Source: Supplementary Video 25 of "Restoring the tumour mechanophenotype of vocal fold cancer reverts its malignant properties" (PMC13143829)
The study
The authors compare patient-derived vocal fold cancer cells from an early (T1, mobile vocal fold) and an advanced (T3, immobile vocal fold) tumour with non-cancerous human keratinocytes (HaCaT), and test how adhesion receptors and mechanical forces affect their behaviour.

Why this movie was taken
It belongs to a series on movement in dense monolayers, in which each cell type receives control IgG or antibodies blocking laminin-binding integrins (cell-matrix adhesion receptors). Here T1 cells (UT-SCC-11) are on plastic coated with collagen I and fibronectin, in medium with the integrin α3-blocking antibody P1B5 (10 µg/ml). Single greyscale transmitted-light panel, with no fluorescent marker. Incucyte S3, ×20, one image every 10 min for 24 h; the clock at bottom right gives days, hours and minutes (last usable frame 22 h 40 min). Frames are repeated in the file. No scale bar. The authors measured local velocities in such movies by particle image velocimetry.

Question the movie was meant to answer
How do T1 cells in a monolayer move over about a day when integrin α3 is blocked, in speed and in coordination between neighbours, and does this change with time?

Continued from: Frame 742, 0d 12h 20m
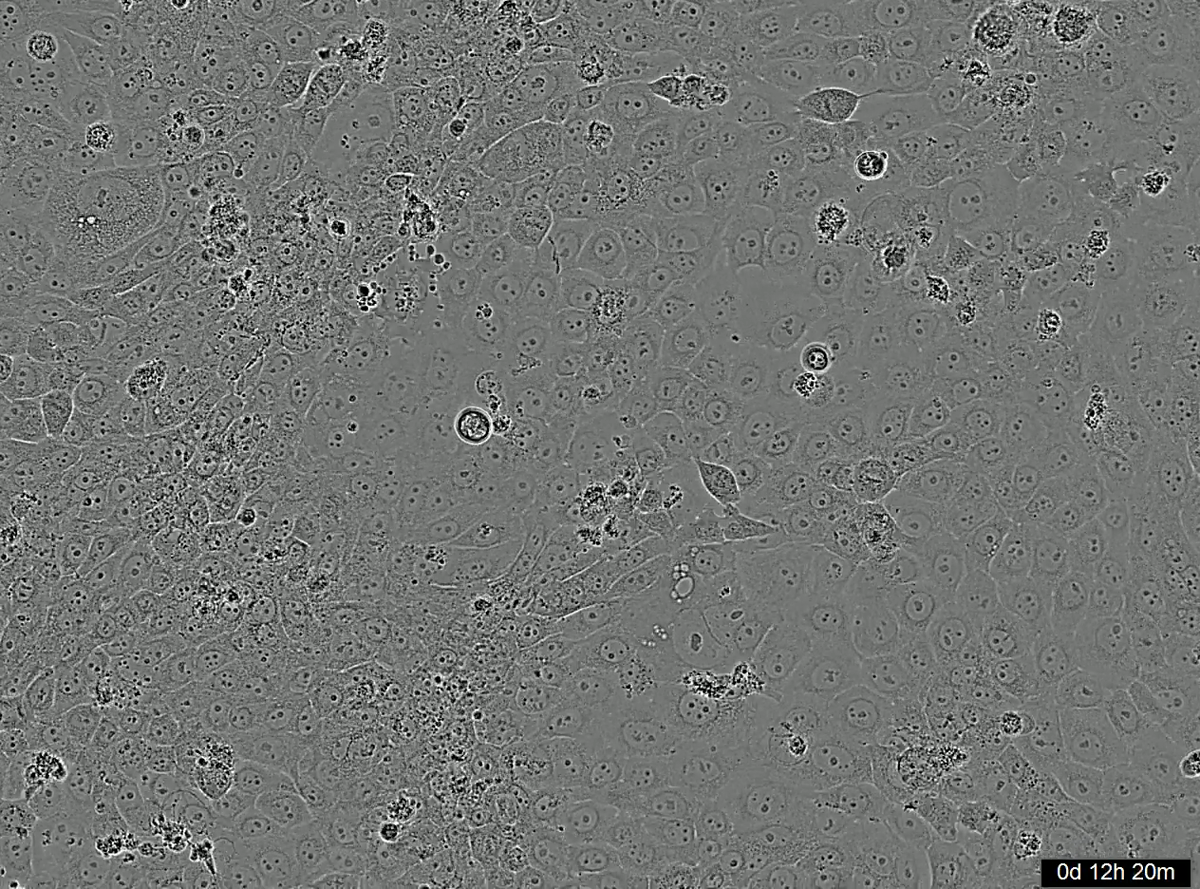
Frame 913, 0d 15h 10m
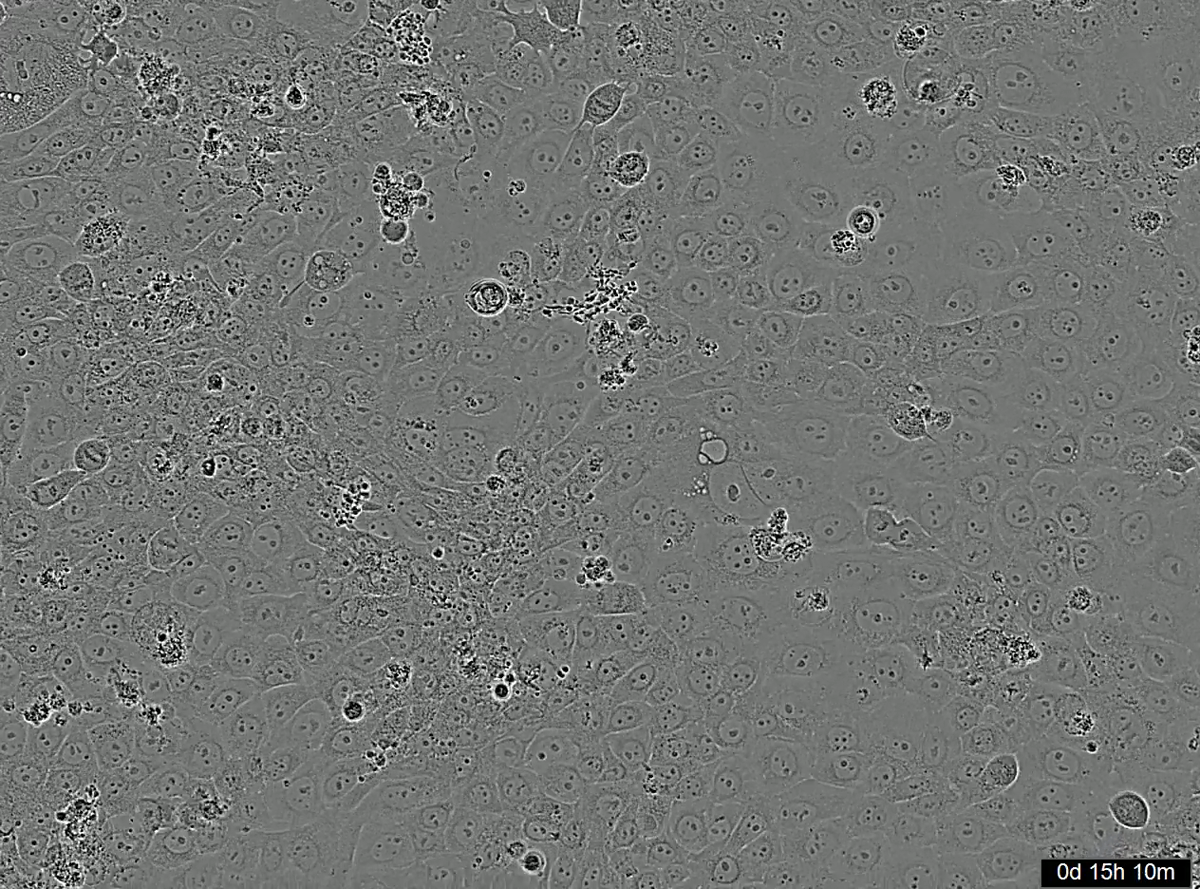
The T1 sheet keeps stretching sideways while staying closed under P1B5. Over nearly three hours, landmarks on both flanks and in the centre advance about equally toward the upper edge, roughly three cell diameters. Sideways, however, the giant cell moves left and right-half cells move right, separating by roughly 15%. That is real tissue deformation, probably absorbed by spreading and cell divisions. The pace matches the previous three hours.

Time spent round may help predict fate. Next to the long-lived round cell near the centre, one neighbour stays rounded from 12h 50m to 14h 10m, blebs by 14h 40m and then scatters, perhaps death after delayed mitosis. The cell beside it rounds after 13h 40m and becomes two angular daughters by 14h 40m. A lower-right cell shows a plate at 13h 10m, a pair at 13h 40m, then flattens. Left of centre, an apparently flat cell blebs by 12h 50m and condenses by 13h 40m, again opening no visible gap.

In the second flat giant cell, near the centre, a cluster of small round, bright-rimmed compartments is clear by 13h 30m, with one larger than the rest. Their round outlines and grouping suggest vacuoles, perhaps a sign of stress in an old or polyploid cell.

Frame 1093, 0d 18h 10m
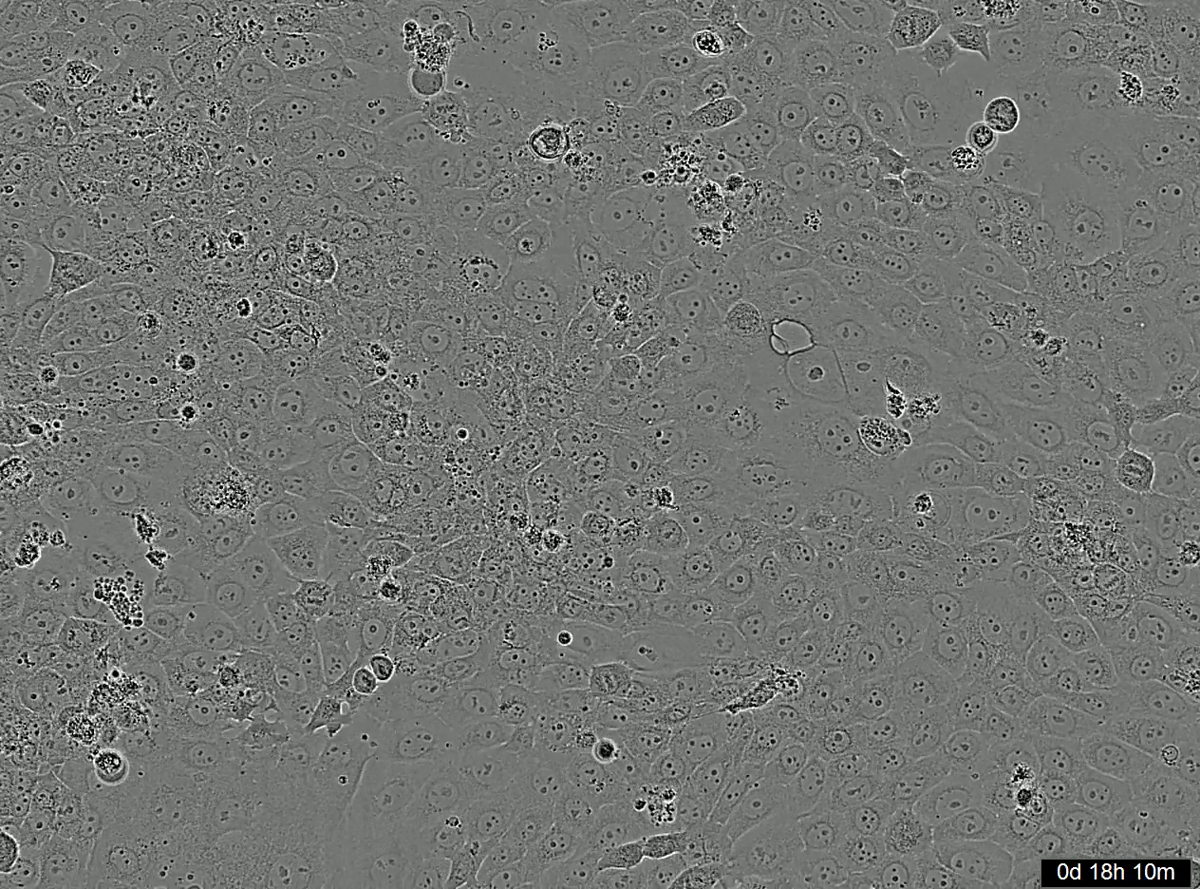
The T1 sheet keeps flowing under P1B5, but its pattern of motion has changed. Over three hours, left and central cells advance about three diameters toward the upper edge, while right-half cells advance about two and move farther sideways. The left side has almost stopped moving sideways, whereas the centre and especially the right now go rightward. This gradient means continued sideways stretching with shear beyond any uniform drift, at a similar overall pace to the previous three hours, so the layer is not jamming.

Turnover persists. In the lower right, two rounded cells divide in succession and flatten by about 16h 40m. In the lower left, two neighbouring ovals at 17h 40m become a round pair and an angular, re-spreading pair by 18h 10m. Nearby, an angular, still attached cell turns into a blebbed cluster over the same half hour, again without an obvious gap.

The main bright-rimmed compartment of the second flat giant cell enlarges steadily, roughly tripling in area between about 15h and 18h, and smaller bright-rimmed vesicles remain attached to its side. Growth from a group of round vesicles favours a swelling or fusing vacuole; a small gap held open by tension remains possible.

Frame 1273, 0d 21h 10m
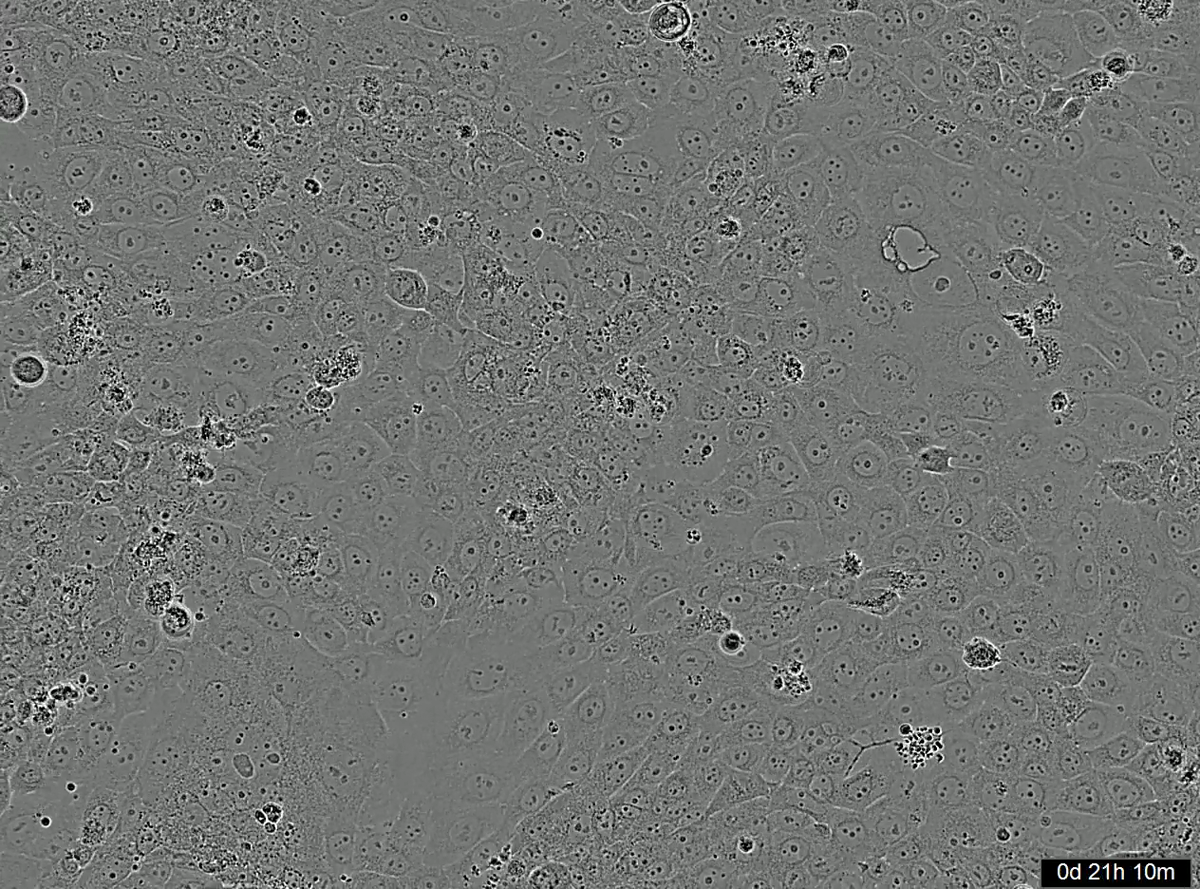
The T1 sheet still flows under P1B5 at a similar pace, but its direction varies across the layer. Over three hours most landmarks travel about three to three and a half cell diameters: a long-lived round cell in the lower left moves mainly toward the upper edge, central cells move diagonally, and a cluster in the lower right moves almost entirely rightward, partly perhaps by sliding over the sheet. The left side now moves rightward too, but the right side still outpaces it, so shear and stretching persist beyond any drift.

In the left half, at least two cells round by 20h 10m, become probable daughter pairs by 20h 40m and blend into the layer by 21h 10m, so re-spreading remains fast late in the treatment. In the lower right, a rounded cell trailing a long process blebs after 20h 40m while the process stays in place, which argues against simple detachment as the trigger.

The compartment of the second flat giant cell goes on enlarging until about 20h, by roughly half again, then stops, and its border turns angular and scalloped with small round vesicles along one side. The attached vesicles fit a vacuole that meets or merges with others; a gap pulled into shape by tension remains possible.

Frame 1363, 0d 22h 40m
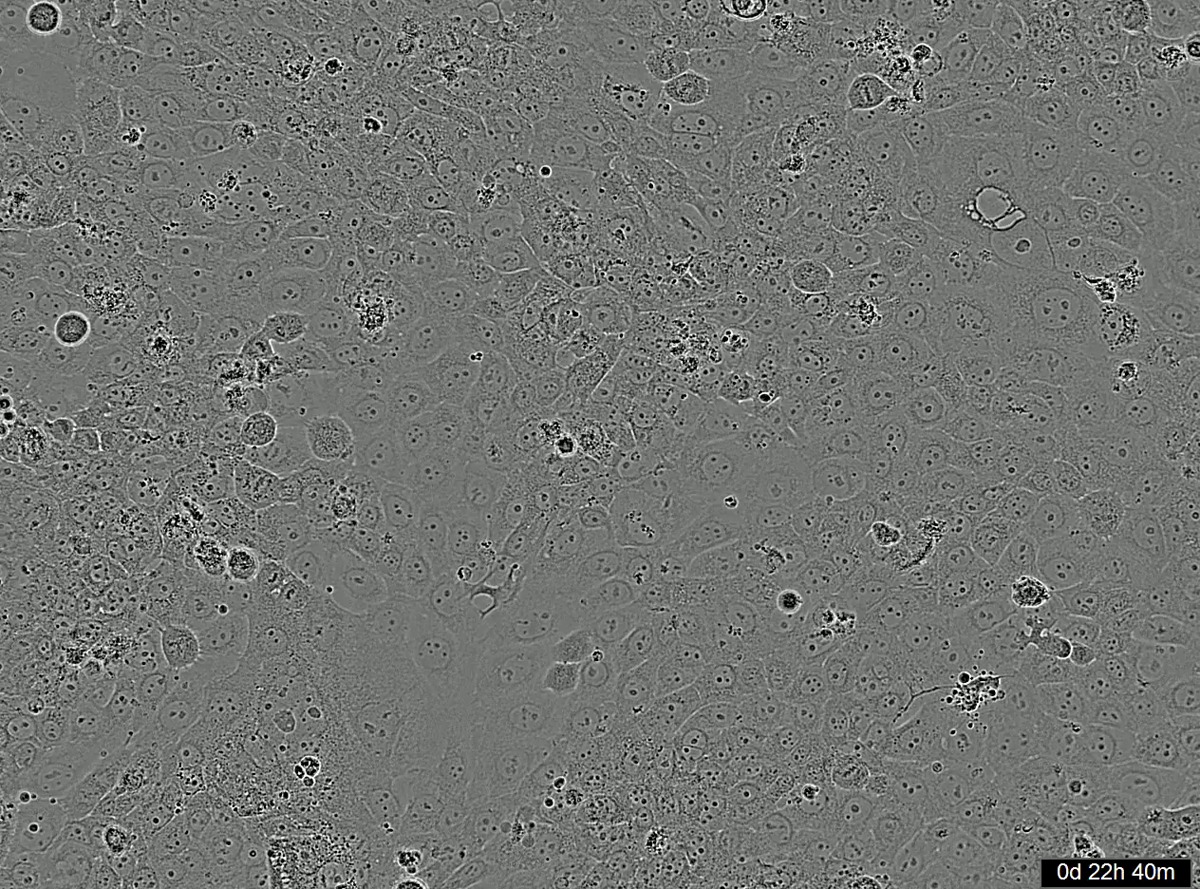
The T1 sheet ends the usable record still flowing and dividing under P1B5, with no sign of jamming. In 90 minutes most landmarks travel a little under two cell diameters, matching the pace since about 9h. The long-lived round cell at the upper left flank moves mostly toward the upper edge, while the second flat giant cell moves mostly rightward, about twice as far as it moves up, so shear and stretching persist beyond any drift.

Beside that giant cell, a cell round from about 21h 40m splits by 22h 20m and has blended into the layer by 22h 40m; a lower-centre cell becomes a clear daughter pair over the last interval. Spindles, cytokinesis and re-spreading thus still work. The blebbed cell in the lower right condenses while its process remains.

The compartment travels with the giant cell and now shrinks by roughly a third, while small bright-rimmed vesicles persist along its side. Loss of volume beside intact vesicles fits a vacuole emptying or dividing better than a widening tear. In the lower centre, a scalloped, bright-edged feature appears, possibly a retracting cell margin or a small tear.

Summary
T1 cells form an epithelial sheet that probably pulls on collagen and fibronectin through integrins other than α3, and on neighbours through junctions. With α3 blocked, the layer never jams. Cells first stream together toward the upper left, and between about 5h and 9h they slow by roughly a fifth. By about 10h they move mainly toward the upper edge, and between 12h 20m and 15h 10m the two flanks separate sideways by roughly 15%. The right side turns rightward first; the left almost stops moving sideways by 18h 10m and follows, more slowly, to 22h 40m. Divisions continue throughout, and daughters often re-spread within 20–30 minutes. Some cells divide while keeping attached tails (3h–4h 50m), so adhesion and cytokinesis still work. Other cells bleb and condense from 3h onward, usually without opening a visible gap; several had been round for hours. The smooth right-hand patch is a flat giant cell, not a gap. From 13h 30m a bright-rimmed compartment grows in a second flat giant cell, peaks near 20h and then shrinks.

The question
Under α3 blockade the monolayer moves about one and a half cell diameters per hour for the first five hours, then about 1.2 from 9h to 22h 40m. Neighbours stay strongly aligned throughout, while larger regions shear and stretch. Direction turns from upper left (0h–5h 30m) through upward (about 10h–13h) to upper right (18h 10m–22h 40m). Stage drift is unlikely to explain the flow: the HaCaT IgG monolayer filmed in the same series moves early but comes almost to rest by about 11h and later, when these cells still travel over a diameter per hour.

In the T1 IgG control, cells also stream as an aligned sheet, starting at a similar or slightly lower speed, about 1.3 diameters per hour, and rising by about a quarter to 1.6, with blebbing cells present too. P1B5 therefore neither stops motion nor breaks coordination; the two movies differ mainly in the slowing with time. With one field each, and with this field carrying more dead clusters from the start, that difference cannot be assigned to α3. Weak effects are plausible, because keratinocytes on deposited laminin-332 resist α3 blockade unless α6 is blocked too (PMC3341393). Replicate velocity maps would settle it.

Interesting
1. A large cell with a three-armed figure divided into three by 7h 50m, and another probably did so at 4h 20m. With giant cells present from the start, this suggests mitotic errors and polyploidy. I am fairly sure of the first and moderately sure of the second. Labelled histones and tubulin, with and without P1B5, would test it.

2. Cells that stayed round for hours tended to die: one round from the start blebbed at 3h, one round since about 1h blebbed by 5h 50m, and one round from 7h flattened without daughters and then blebbed by 11h 20m. Death or slippage after mitotic arrest would fit (PMC3006339), but others died while still spread (7h–7h 30m), so causes differ. I am fairly sure of the sequence, not of apoptosis. A chromosome label and a caspase reporter would help.

3. The compartment in the second flat giant cell began as one of several small vesicles (13h 30m), enlarged about fivefold to 20h and shrank by about a third by 22h 40m. I favour a vacuole over a gap under tension. Membrane labelling and an extracellular dye could separate these.

